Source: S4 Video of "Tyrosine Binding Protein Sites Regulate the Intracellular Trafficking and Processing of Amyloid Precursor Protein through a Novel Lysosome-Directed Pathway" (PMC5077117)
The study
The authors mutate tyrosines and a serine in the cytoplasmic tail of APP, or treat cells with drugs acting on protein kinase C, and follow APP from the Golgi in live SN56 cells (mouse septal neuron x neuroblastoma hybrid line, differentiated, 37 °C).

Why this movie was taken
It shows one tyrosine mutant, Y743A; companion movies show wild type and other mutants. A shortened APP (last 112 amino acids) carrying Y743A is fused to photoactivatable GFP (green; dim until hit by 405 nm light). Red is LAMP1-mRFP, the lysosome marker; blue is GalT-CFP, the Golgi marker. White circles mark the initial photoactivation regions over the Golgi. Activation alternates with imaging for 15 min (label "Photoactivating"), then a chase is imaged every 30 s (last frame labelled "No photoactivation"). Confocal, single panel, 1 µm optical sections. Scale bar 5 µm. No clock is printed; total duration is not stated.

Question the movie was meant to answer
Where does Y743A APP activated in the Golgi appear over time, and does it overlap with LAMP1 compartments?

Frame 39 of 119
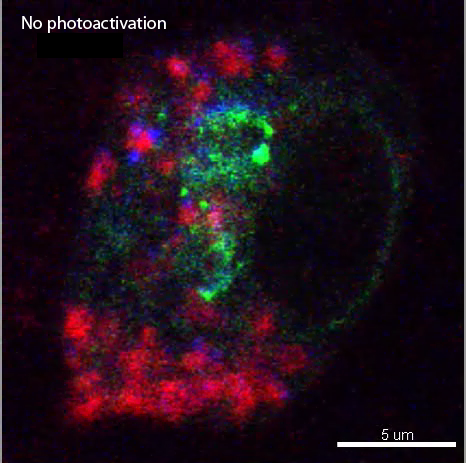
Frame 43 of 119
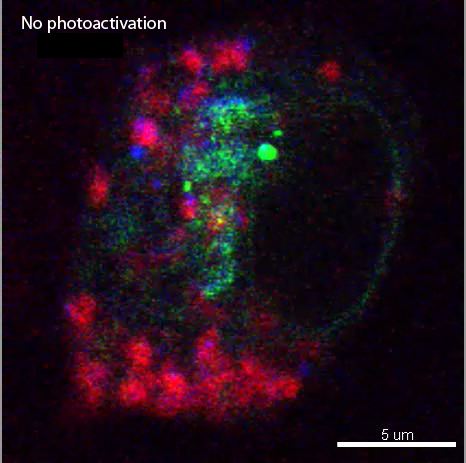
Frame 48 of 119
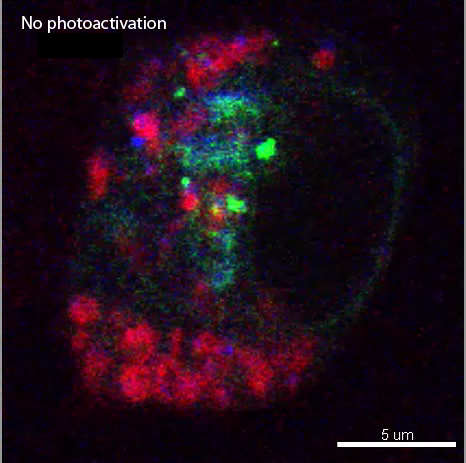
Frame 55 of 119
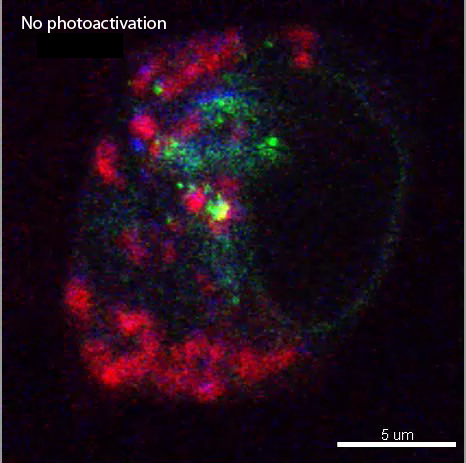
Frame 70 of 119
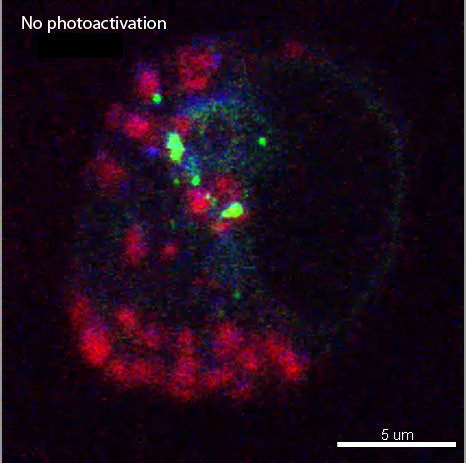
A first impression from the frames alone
APP concentrates into two dense bodies after activation has stopped. Seen: as diffuse ribbon APP fades, a bright body appears at mid-stalk by frame 54 and another at the outer bend between about frames 58 and 70. New deliberate activation cannot explain a local rise during the chase. Inference: dispersed APP is being gathered into TGN domains or endosomes, possibly after slowed exit in the Y743A mutant; movement into the 1 µm section is the main alternative. Y743 loss could matter if its adaptors drive exit, but one cell cannot show that.

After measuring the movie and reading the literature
Late bright APP spots beside a fading Golgi
After the activating light is switched off, labelled amyloid precursor protein does become more concentrated in bright spots by the fading Golgi in this one cell, but a single thin optical slice cannot tell gathering from spots moving into view, and late spots are also seen in the wild-type cell and three of the four other mutant cells examined.

Two tests the claim needs cannot be run: a 3D balance of body gain against ribbon loss, and TGN or Rab5 labelling in this cell. The cause is therefore untested.

What is seen, in one Y743A cell: total green falls smoothly after frame 31, yet from frame 58 to 71 signal in bright spots rises 37%, and spots nearly double their share of the green. The outer-bend body grows about threefold; the mid-stalk body appears earlier than described and blinks. Spots become fewer and brighter, then are nearly gone by about frame 100. So the first reader's late concentration is real in the plane.

The account was incomplete. A bright right-bend body, formed during activation, fades as the others take over. The three together held 171k at frame 32, 175k at 47, 99k at 50, 89k at 59 and 168k at 71: a recovery, with one equally large drop in three frames. The Golgi also reshapes.

Is this gathering or movement? Blinking, replacement and Golgi reshaping favour bodies moving through a 1 µm section. Several measurements go against a simple focus explanation: lysosome and Golgi signals in the same windows do not blink with the bodies; GalT near the outer body rose only about 10% while body green tripled; blue per green fell as it first brightened; GalT at mid-stalk was flat. But a preformed, APP-rich, GalT-poor body moving in would look identical. I put movement at about 50% and gathering at about 40%, perhaps together.

Mutant specificity has no support. Late local rises occur in 4 of 5 other movies, including the one wild-type cell, where a body appears near a LAMP1 structure by frame 50-52. Net spot rise is less general: clear at both thresholds in 2 of 5, one of them probably refocus; in wild type small and threshold-dependent; in S711A negligible. With one cell each, neither a mutant effect nor its absence is established.

The mid-stalk body partly overlaps LAMP1, later lies beside it; its identity is unknown.

The paper plots only the end of activation (Fig 1), and I found no account of the chase bodies. The nearest opened paper, PMC4237969, shows wild-type APP reaching LAMP1 compartments and fading during the same chase. PMC9352552 shows juxtanuclear APP becoming punctate. What remains new is a transient in-plane rise in one cell: a modest further case. A z-stack chase with TGN46 and Rab5 in several cells per construct would decide it.

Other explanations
1. Local gathering of dispersed APP into Golgi-adjacent domains or endosomes (about 40%). For: net in-plane spot signal +37% as diffuse green falls, smooth outer-bend rise, APP enriched relative to GalT, plane stable. Against: sum does not pass its frame-32 value; three-frame drop at 47-50; mid-stalk blinking; a preformed APP-rich body entering the plane gives the same data; no 3D balance.
2. Y743A-specific slow exit (under 5%). Against: late local rises in the one WT cell and 3 of 4 other mutant cells. Caution: the WT net spot rise is small (24k to 33k) and absent at the lower threshold, so a quantitative mutant difference is not excluded, only unsupported at one cell each.
3. Delivery to LAMP1 compartments (mid-stalk only, about 15%, may coexist). For: yellow pixels at frames 52, 55, 61; red about 1.2 times ring to frame 70. Against: pixel correlation 0.15-0.27, ratio 0.99 at 71-79, red excess negative at 72-83.
4. Photoactivation by imaging light (under 5%): total falls throughout.
5. Display gain change (under 3%): steps only at frames 9 and 11.

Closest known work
Nearest: PMC4237969 (opened at passages). Same group, same paGFP pulse-chase in SN56 cells; WT APP reaches LAMP1 compartments during activation and fades over about an hour. Same: construct, chase, bright bodies then loss. Differs: WT, compartments marked, and the passages read report no late rise after activation.
PMC9352552 (opened at passages): RUSH in HeLa; APP gathers juxtanuclear, then puncta appear; Y682A or AP-1 loss holds APP in the TGN. Differs: different tyrosine (Y738 in APP751 numbering), ER release.
PMC9303681 (opened at passages): APP segregated from BACE1 through the Golgi. Differs: no chase of Golgi-activated APP.
PMC3139598, PMC4982022: search results only, not opened.
Left as new: only a transient rise in in-plane spot signal after activation, in one Y743A cell.

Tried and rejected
My first reading, that arrival of Golgi membrane in the section explains the outer body, was weakened by a check (GalT rises too little and too late) and its probability lowered.
Event counts per movie (Y743A 11, WT 5, Y709A 13, Y738A 36, S711A 0, S711E 27) are not used as rates: brightness, zoom and plane stability differ, one cell each, other chase starts set by eye. S711E has no activation label and its first events (frame 45) are borderline.
Net spot rise by movie, threshold 60 then 40: Y743A 46k/30k; WT 10k/4k; Y709A 35k/38k; Y738A 89k/81k, but at different times, so not consistent; S711A about 6k/6k from near zero; S711E 64k/66k with total green also rising.
First blob list printed nothing. Pixel correlation with LAMP1 or GalT was too weak to assign an organelle. Absolute green/blue ratio is limited by clipping.

